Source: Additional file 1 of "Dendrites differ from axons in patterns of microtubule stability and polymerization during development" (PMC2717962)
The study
The authors grow hippocampal neurons from embryonic day 18 rats in culture and compare microtubule stability and polymerization in axons and dendrites as the cells develop, using immunostaining of fixed cells and live imaging.

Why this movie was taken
It is an example of the recordings used to measure microtubule polymerization with kymographs. According to the caption it shows a portion of a dendrite at 2 days in vitro. The neuron expresses EB1 tagged with GFP (shown in grey); EB1 binds the plus-ends of microtubules while they are growing, so a moving bright spot (a 'comet') marks a growing end, and diffuse signal is unbound protein. Single panel, widefield fluorescence, one focal plane. The caption gives 10 s in total, 500 ms exposures in a continuous stream; the file has 16 frames, so the exact frame interval is uncertain. No clock or scale bar is printed.

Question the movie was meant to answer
Where along the dendrite do microtubules polymerize, and in which direction or directions, relative to the cell body, do the growing ends move?

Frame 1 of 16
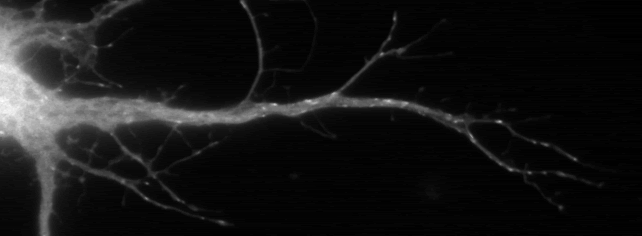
A young hippocampal neuron is extending a tapering, branched process, described as a dendrite, whose microtubules give it support and carry motor-driven traffic. Each microtubule grows by adding GTP-tubulin mainly at its plus end. EB1 binds the fresh cap there and falls off as the lattice matures behind it, so an EB1-GFP comet marks a plus end that is growing now; stable or shrinking microtubules go unmarked.

Comet direction therefore reports microtubule polarity. From other work, axonal plus ends point almost uniformly away from the cell body, whereas dendrites hold both orientations. In cultured rat hippocampal neurons even early neurites are already mixed, although most growing ends in them point outward (PMC12718633). The recording asks where this dendrite stands at 2 days.

In this frame, candidate growing ends are already widespread: short bright spots lie along the shaft, near branch points and out in thin terminal branches, some close to the tips. Assembly is thus probably not confined to the cell body or to the tips. The soma and thick dendrite base hold abundant diffuse EB1-GFP, and in widefield this haze hides comets, so their apparent scarcity there need not mean less growth. One still frame cannot show direction, or separate true comets from stationary accumulations; movement will decide both.

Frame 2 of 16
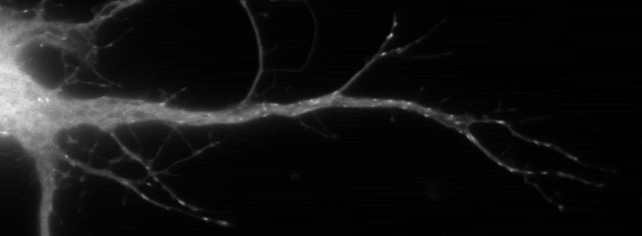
Growing microtubule ends are turning over quickly while the dendrite itself keeps its shape, so the change lies in polymerization inside an existing arbor. Where the dendrite leaves the soma, a pair of faint EB1-GFP spots is now much clearer and slightly displaced. Another spot has appeared at the base of a thin neighbouring process, where none stood out before. These are probably plus ends that have started growing, sped up enough to lengthen their EB1-binding cap, or risen into the focal plane. Their visibility through the haze supports the earlier caution that few visible comets near the soma need not mean little growth.

Farther out, several spots along the upper margin of the shaft and in a terminal branch lie slightly farther from the soma than before, by steps much shorter than the gaps between them. That fits plus ends growing outward, although a single step per spot is modest evidence. Spots near the tip of a distal side branch have also rearranged. Others barely move and may be paused ends or accumulations.

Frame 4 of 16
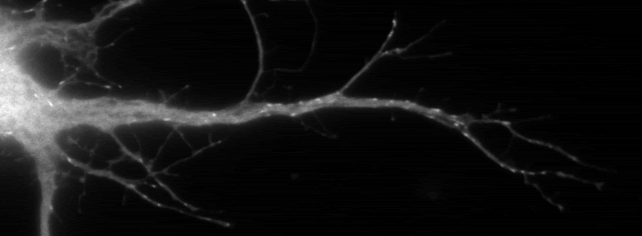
Growing plus ends can now be followed, and most of them travel outward. At the base of the dendrite, the more distal EB1-GFP spot of the earlier pair advances into the shaft and stretches into a streak, while its partner dims and shifts slightly back toward the soma. The spot at the base of the thin neighbouring process moves outward along it, and another comet moves toward the tip of a fine process on the opposite side. There a third spot creeps toward this soma, but that process meets a tangle of others, so its parent, and hence its polarity, is uncertain.

These steady displacements fit tubulin addition at plus ends. The streak may be a longer EB1-binding cap, motion during the exposure, or both. The middle of the shaft takes part as well: spots along its upper margin advance away from the soma in successive small steps, so plus-end-distal microtubules reach well beyond the base. On the lower margin, between the two main side branches, a spot brightens sharply but stays put, so it cannot report polarity. Near the tip of the long thin neighbouring process, one spot fades, probably because growth paused or the end left focus, while the tip-most one still edges forward.

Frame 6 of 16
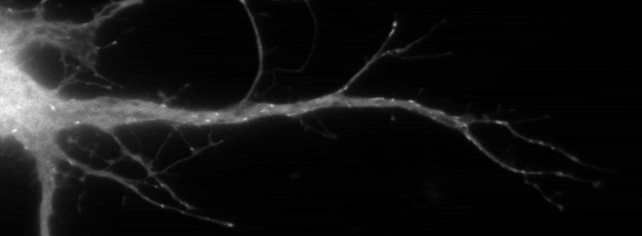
Plus ends are growing in both directions along the dendrite, with outward growth the commoner. In the mid-shaft, upper-margin EB1-GFP spots keep stepping away from the soma. Between the two main side branches, however, the bright spot on the lower margin that had stood still now steps toward the soma twice in succession. It is the first candidate in the dendrite itself for a microtubule with its plus end pointing inward.

Near the soma, one comet advances steadily from the soma's lower edge toward the dendrite base. The leading spot of the earlier pair dims, then reappears a little farther into the dendrite, probably the same plus end continuing after a brief loss of EB1 or focus. Its partner disappears, as does the spot that seemed to creep somaward in the tangled process.

A new spot at the dendrite's lower margin and another at the base of a short side protrusion then hardly move, so they cannot yet report polarity. In a fine process across from the dendrite, a comet inches outward, whereas bright spots near neighbouring tips dim in place, consistent with ends pausing, shrinking or leaving focus.

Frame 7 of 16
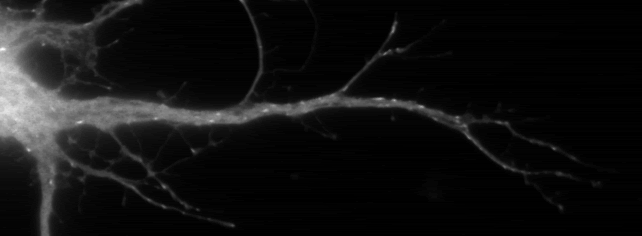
Plus-end growth near the soma switches sites quickly: some ends stop recruiting EB1 while others grow on. The spot at the dendrite's lower margin, which earlier could not report polarity, now stretches along the shaft and shifts away from the soma. That fits a plus end growing outward, although one short step is modest evidence.

The leading spot at the dendrite base fades almost in place, and the comet at the soma's lower edge is no longer distinct. Their caps were probably lost as growth paused or gave way to shrinkage, though movement out of focus could look the same. Just beyond that edge, a faint spot at the base of the neighbouring process brightens with a small outward shift. Another bright comet moves within the soma, where growth direction says nothing about dendritic polarity.

Fine-process spots dim, but the diffuse EB1-GFP of the whole cell falls by about a tenth as well, so much of this reflects less light reaching the camera rather than lost caps. In the mid-shaft, upper-margin ends advance outward again, while the somaward spot on the lower margin dims and makes only a slight further step inward.

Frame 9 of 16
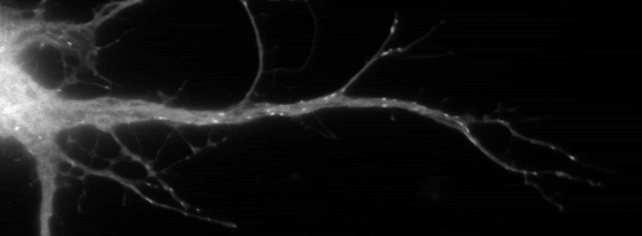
Plus ends are growing in both directions in the mid-shaft. On the lower margin between the two main side branches, the somaward EB1-GFP spot brightens again several steps nearer the soma, on the same line as its earlier moves. Repeated travel in one direction argues that this is a microtubule whose plus end points toward the cell body. A second end now approaches it from the soma side, growing outward. Just beyond the upper side branch, another lower-margin spot also shifts inward, so far only a short way.

Outward growth remains the commoner. In the proximal shaft, two well-separated lower-margin spots keep their spacing to neighbours and advance by small, similar steps away from the soma, as expected for distal-pointing microtubules adding tubulin. In the upper terminal branch, the two spots behind the tip edge toward it.

Nearer the soma, the dendrite-base comet creeps outward while dimming. The end entering the neighbouring process lengthens into a streak, then is lost, while other spots appear within the soma. These caps probably shrank as growth slowed, or left focus. In a process across from the dendrite, a faint spot brightens into a comet.

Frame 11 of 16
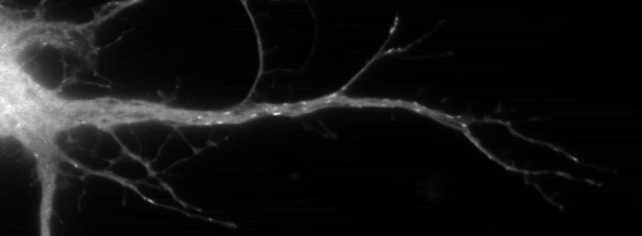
Oppositely oriented plus ends meet in the mid-shaft. On the lower margin between the two main side branches, the somaward EB1-GFP spot and the outward one close the gap between them, show as a single streak and then merge into one bright spot. Two antiparallel microtubules whose growing ends draw level would look like this, which supports mixed polarity here. While they overlap, they cannot be told apart. The slower somaward spot beyond the upper side branch shifts a little farther inward.

Outward travel still predominates, now also in a distal terminal branch. There, a spot behind the tip holds place briefly, then advances toward it. In the proximal shaft, a spot before the first side branch takes another outward step. In the upper terminal branch, the spot nearest the tip edges forward while the one behind it holds place.

Caps also disappear quickly: the process across from the dendrite carries its comet outward before dimming, and two soma spots fade, probably as growth slows or the ends leave focus. The dendrite-base comet advances only slightly, so it may be growing slowly.

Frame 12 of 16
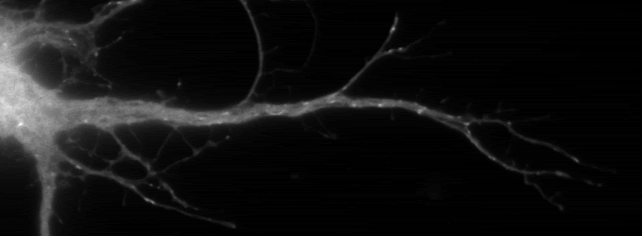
Plus ends keep growing outward near the soma and in the distal dendrite. Three EB1-GFP spots in the process across from the dendrite step away from this soma, while a neighbouring spot near the soma dims with no clear advance. Their shared direction suggests similarly oriented microtubules, provided this neuron owns that tangled process. A spot in the distal shaft, before the terminal fork, also shifts a little farther out, extending the evidence for plus-end-distal growth.

The dendrite-base comet, which seemed slow, makes a clearer step into the shaft. In the soma, a weak spot brightens with a small shift; its cap may have enlarged, or the end may have come into focus.

In the mid-shaft, the merged spot separates into two, one on each side of the meeting point, as expected if the two ends have grown past each other. The slower spot beyond the upper side branch takes another somaward step.

Spots throughout the arbor dim together, but so does the diffuse EB1-GFP, by about a tenth everywhere. That points to a dip in illumination rather than to caps weakening across the cell.

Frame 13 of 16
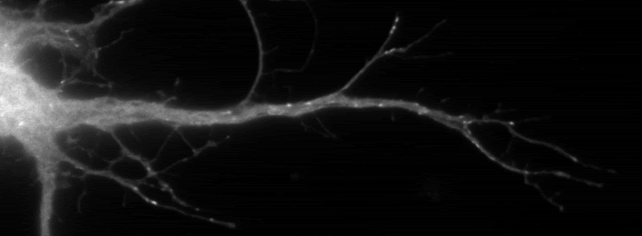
Neighbouring plus ends are growing at different rates. In the process across from the dendrite, the EB1-GFP comet farthest from the soma takes another full step outward, while the two behind it move less than half as far. Unequal steps, beside a nearly stationary soma spot, argue against whole-field drift and fit independent tubulin addition at each end.

In the thin process touching the dendrite base, a faint spot becomes bright and shifts slightly toward this soma. It may be a plus end nearing the process's tip, or an inward-growing one. The process itself also shifts and its parent is uncertain, so it does not establish mixed polarity in the dendrite.

The dendrite-base comet is faint but takes another outward step, so this end is still growing. A second spot brightens nearer the soma, where the earlier leading end had passed. In the mid-shaft, the somaward end on the lower margin edges inward past the meeting point, dimly, while the slower one beyond the upper side branch stays put. Spots brighten across the arbor as the diffuse EB1-GFP also recovers, which confirms that the preceding dimming was mostly not cap loss.

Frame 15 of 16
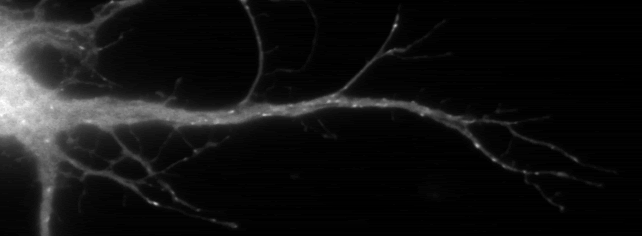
Plus ends keep growing in opposite directions in the same stretch of shaft. On the mid-shaft's lower margin, the somaward EB1-GFP spot brightens again and moves clearly toward the soma, well past the point where it met its outward-growing neighbour. The slower spot beyond the upper side branch takes another small step inward. Before the first side branch, a shaft spot on the upper margin steps outward.

At the dendrite's lower margin, the base comet brightens, then dims, and still gains a little ground outward. A second end behind it, where the earlier leading end had passed, also moves into the dendrite. In the process across from the dendrite, the leading comet keeps advancing away from this soma in even steps; one behind it fades and the other stays put. A new spot brightens at the soma's lower edge and steps toward the neighbouring process.

At the distal fork, two caps lengthen into streaks before vanishing, and a spot in the lower branch brightens but stays put. The somaward candidate touching the dendrite base fades without clear further travel. Nearby thin processes visibly bend, probably through actin activity, and could carry spots sideways.

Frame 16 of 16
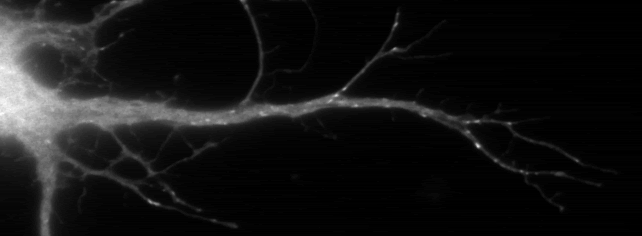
Several caps near the soma weaken while growth in the dendrite continues. A soma spot and an end at the dendrite base fade, and the leading comet in the process across from the dendrite dims and slows. The comet in the thin neighbouring process is almost gone. The diffuse EB1-GFP does not fall and spots in the shaft do not dim together, so these are probably individual ends slowing, shrinking or leaving focus. The spot at the soma's lower edge stays bright and edges onward. The comet on the dendrite's lower margin takes another outward step, adding to its steady plus-end-distal track.

In the mid-shaft, the somaward spot on the lower margin moves inward once more. Just beyond the distal fork, the brightest spot stays put while brightening. A thin process beside the dendrite base swings toward the shaft, probably by actin-driven movement.

Overall, candidate growing ends run from soma to terminal branches, and most that can be traced move outward. A minority in the shaft move somaward over many frames, so this dendrite already carries microtubules of both orientations. Ten seconds of crowded, single-plane imaging is too little for a reliable ratio.

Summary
Microtubules support the dendrite and carry its traffic. EB1-GFP binds the fresh cap on a growing plus end and is lost when growth stops, so each comet reports local assembly and its direction reports polarity. If 16 frames span 10 s (about 0.6 s each, approximate), the movie samples only short stretches of growth.

At the start, candidate ends were already spread from soma to terminal branches. By about 2 s (frame 4), ends at the dendrite base, in the mid-shaft and in neighbouring processes were moving outward. From about 3 s (frame 6), one end on the lower margin of the mid-shaft moved toward the soma; it met an outward-growing end at about 6 s (frame 11), appeared to pass it, and was still moving inward at the end. A slower end beyond the upper side branch also went somaward from about frame 8. Outward growth continued throughout, including an end at the dendrite base followed from frame 5 to 16. Caps appeared and faded as ends probably started, slowed, shrank or changed focus, but the general dimming at frames 7 and 12 also affected diffuse signal and was probably illumination. The main arbor kept its shape, and only thin processes visibly bent.

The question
Location: growing ends occur along the whole dendrite, from base through shaft to terminal branches (frames 1, 6, 9, 13, 16), although somatic haze and crowding prevent comparing their density.

Direction: both, with outward growth clearly the commoner. Ends move away from the cell body at the base (frames 2–7, 5–16), along the shaft (frames 1–16) and in terminal branches (frames 1–4, 9–11). About a dozen shaft ends could be followed outward for at least five frames, against two somaward. One somaward track (frames 4–16) is persistent, and at least as fast as most outward ones; its identity is least certain where it crosses its neighbour (frames 10–12). The second (frames 8–16) is slower and less secure. Other somaward candidates took only a few steps, or lay in processes of uncertain parentage. Mixed polarity is therefore supported, but the counts are too small for a reliable ratio. This fits other work in which early rat hippocampal neurites hold both orientations while most growing ends point outward (PMC12718633).

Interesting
1. Neighbouring ends in one fine process grow at different rates: the leader takes full steps while two behind it move less than half as far (frame 13), and the leader keeps going as they fade or stall (frame 15). Local regulators or individual cap stability could explain this. I am moderately confident, because focus affects visibility but not unequal steps. Faster confocal or TIRF imaging with labelled tubulin would test it.

2. Two oppositely growing ends on the same margin of the shaft draw level and seem to pass (frames 9–13). Antiparallel microtubules therefore probably lie close together at 2 days. I am moderately confident, since the spots merge as they meet. Finer time sampling, or cutting microtubules with a laser to expose new plus ends, would test it. By contrast, the bright spot just beyond the distal fork stays put (frames 13–16) and could be a paused end, overlapping ends or an EB1 accumulation; photobleaching to measure EB1 exchange would help.

3. Plus ends travel along thin side processes (frames 2–13), some of which bend while the shaft stays still (frames 15–16). Microtubule entry might help stabilize a new branch. Confidence is low, as the movie is too short to show consequences. Imaging EB1 and actin together for hours would show whether invaded processes survive longer, and low-dose nocodazole whether entry matters.

